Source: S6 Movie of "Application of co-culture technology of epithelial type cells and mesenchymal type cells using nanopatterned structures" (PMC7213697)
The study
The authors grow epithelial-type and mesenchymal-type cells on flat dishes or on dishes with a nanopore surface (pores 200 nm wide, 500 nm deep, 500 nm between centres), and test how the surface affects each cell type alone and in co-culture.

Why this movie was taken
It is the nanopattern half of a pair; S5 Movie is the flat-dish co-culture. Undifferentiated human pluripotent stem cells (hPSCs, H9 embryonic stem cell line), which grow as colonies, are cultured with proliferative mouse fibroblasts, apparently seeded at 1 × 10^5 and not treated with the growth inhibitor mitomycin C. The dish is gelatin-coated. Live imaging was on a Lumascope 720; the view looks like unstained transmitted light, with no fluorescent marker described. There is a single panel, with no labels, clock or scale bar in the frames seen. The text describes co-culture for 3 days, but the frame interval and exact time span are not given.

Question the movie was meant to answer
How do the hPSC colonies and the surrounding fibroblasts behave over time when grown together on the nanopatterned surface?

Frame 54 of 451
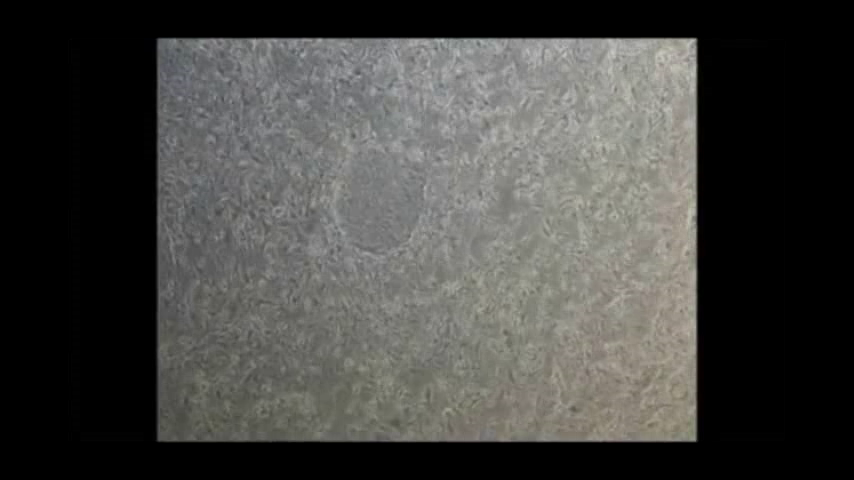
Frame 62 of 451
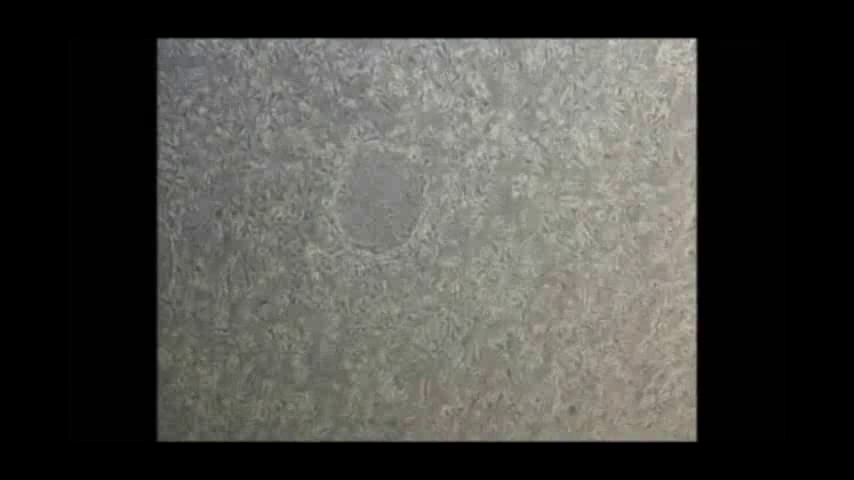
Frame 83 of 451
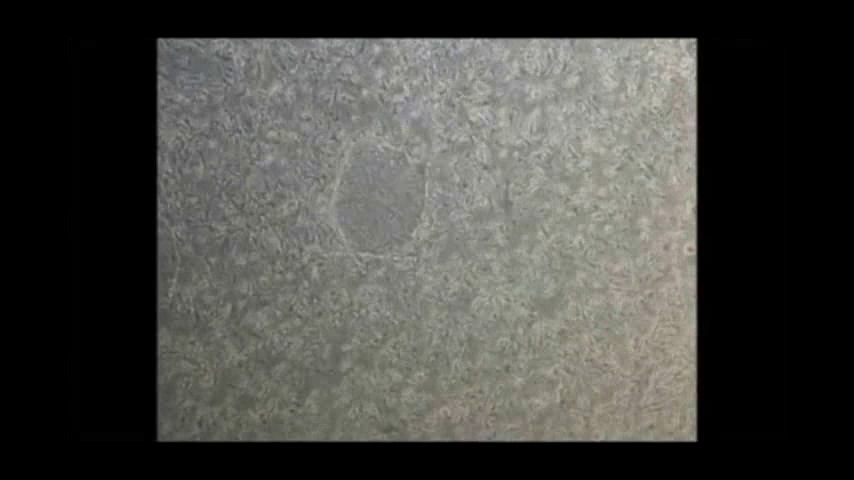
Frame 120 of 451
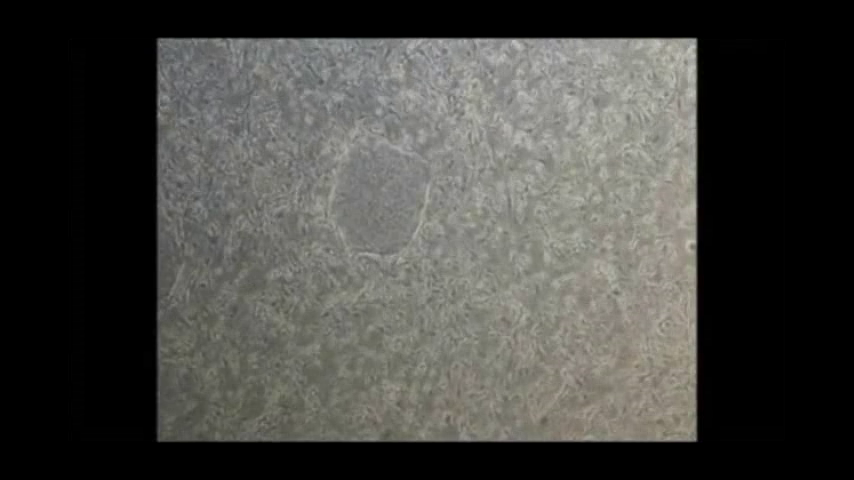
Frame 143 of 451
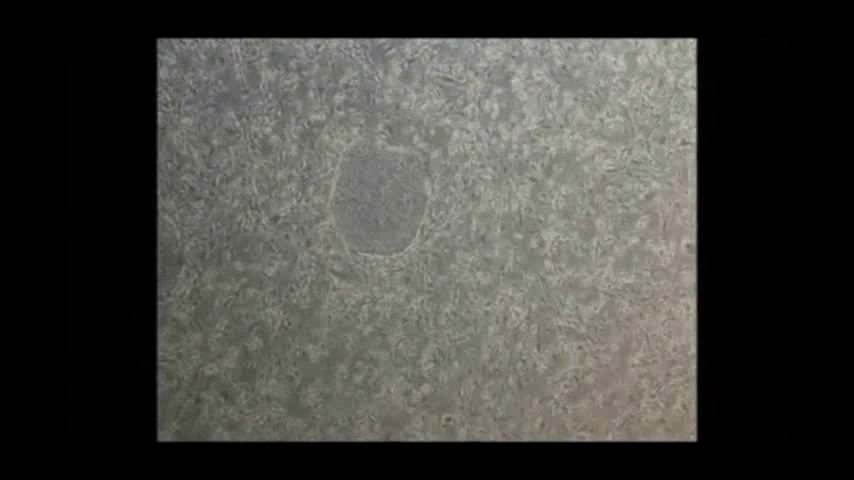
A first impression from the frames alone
The colony grows one-sidedly: its lower margin is almost pinned while the top advances several-fold farther. Seen: after the early view shift, the lower edge stays at nearly the same place from about frame 83 to the end. Over the same period the top moves far outward into a peak, the left side moves clearly and the right moves less, so the colony's centre shifts upward. Known: an isolated hPSC colony growing by division usually expands roughly evenly. Inference: something local holds the lower edge. Candidates are the band of slender fibroblasts that repeatedly lines it (frames 27, 143-288), a matrix cable they deposit, a local difference in the surface, or attraction toward the upper side. The notes described unequal margins interval by interval but not that one margin stays pinned for most of the movie.

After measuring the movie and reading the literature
One stem-cell colony grows unevenly, cause unknown
In the one stem-cell colony filmed, the lower and right edges barely pass their early rim until late in the movie while the upper and left edges move out sooner and farther, but nothing measured shows that neighbouring fibroblasts hold the slow edges back.

What cannot be settled comes first. Only one expanding colony exists (1 of 1), so chance cannot be separated from a local cause; the band cannot be cut or stained; and the one test of the band that could be run gave no support.

The movie follows a human embryonic stem-cell colony inside a live fibroblast layer. The first reader saw the lower margin stay put while the top moved several times farther, and suspected something local holds it, perhaps a band of slender fibroblasts.

Stage drift is an unlikely cause: the one real jump is at frames 16-17, and background registration afterwards is flat to about 1 px, though distant segments match only weakly.

To avoid drawing an edge, I asked when fixed strips outside the early rim become colony-like. By texture the first strip fills at frames 207-235 on the left, 259-288 at the top, and only 321-360 at the bottom and right. By the end the colony reaches 16-23 px beyond the early rim at top and left, 9-16 px at the bottom and 2-9 px at the right. By darkness the first lower strip is never filled. So the lower margin is nearly stationary beyond its early rim to about frames 288-320, as the reader said; after that the measures disagree, and late texture near the lower rim is itself unreliable. The right side lags too, so this is not one special margin.

Drawn contours agree on rank less firmly: top against bottom is 32:26 px by texture, with a known bias that lowers the bottom to roughly 17, 30:20.5 by rim, 27:18 by classifier and 36:13 by darkness. Uncorrected texture sectors do not single out the bottom, and the centroid rises only about 3 px. 'Several-fold' rests on darkness alone.

The fibroblast band: the lower and lower-left rim is best lined and the top least, but the well-lined left is fast and the less-lined right and lower right are slow. Across twelve sectors r = -0.48, p = 0.29; alignment does not predict the next advance, r = -0.05. Alignment could also result from a slow edge. The flat-dish movie offers no comparison.

The paper reports compact, well-rounded expansion and diameters, not unequal sides; S1 and S3 Figs could not be displayed. Colony drift during growth is known in feeder-free H9. The most likely account is irregular growth of a single colony (about 60%); restraint by fibroblasts remains possible but untested. Interest is low.

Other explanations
1. Tangential fibroblast band restrains the slow side. Tests came out without support: alignment against total advance over 12 sectors r = -0.48, rotation/reflection p = 0.29; lagged r = -0.05 and -0.13, inside the rotated controls. Against: the left is well lined (0.23) yet fast; the right (0.16) and lower right (0.17-0.19) are less lined yet slow. For: a band is visible at the lower rim, down and lower-left are the best lined (0.27-0.35) and the top the least (0.07). Twelve sectors of one colony give little power, and alignment may follow slow edge motion. Probability 0.20 as a contributing cause. Cutting or staining the band cannot be done from the movie.
2. Edge-definition artefact: phase halo early, fibroblast overlap or rising grain late. For: darkness and texture disagree about the lower edge after frame 320; synthetic bias. Against: before that, both put up and left ahead of down. Sets the ratio; 0.12 for most of the effect.
3. Local substrate or attraction upward: no test possible; 0.06.
4. Field drift: 0.02.

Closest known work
Nearest opened: PMC11595361 (passages) tracks migration of H9 and iPSC colonies during growth in bright field. Same: colonies of the same line shift while growing. Differs: Matrigel or other feeder-free coating, no edge-by-edge advance, no fibroblast rim. 
PMC4743914 (opened, passages): hESC colony time-lapse with centroid displacement and protrusions; no edge-by-edge comparison in the passages read. 
PMC4585749 (opened, passages): hESC colony edges have stronger traction, which varies with curvature; colonies called asymmetric; no pinning. 
PMC7213697 (opened, source): same colony, growth and diameter only. 
PMC7174381 (seen as search abstract only): colony boundary speed in a contact-inhibition model. 
Left as new: only the description of unequal sides of one colony inside a live fibroblast layer.

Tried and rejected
My first report said the lower edge creeps outward throughout; the fixed-strip test went against that up to about frame 320, and the claim is withdrawn. First registration script failed. Threshold edges on spokes jumped in late frames; unused. Random forest sits inside the early rim. Green-minus-red boundary is compression blocks and absent early. Texture contour has a bias at the lower edge. Alignment tests gave no association beyond chance. S5 has no clean expanding edge. S1 and S3 Figs not displayable.

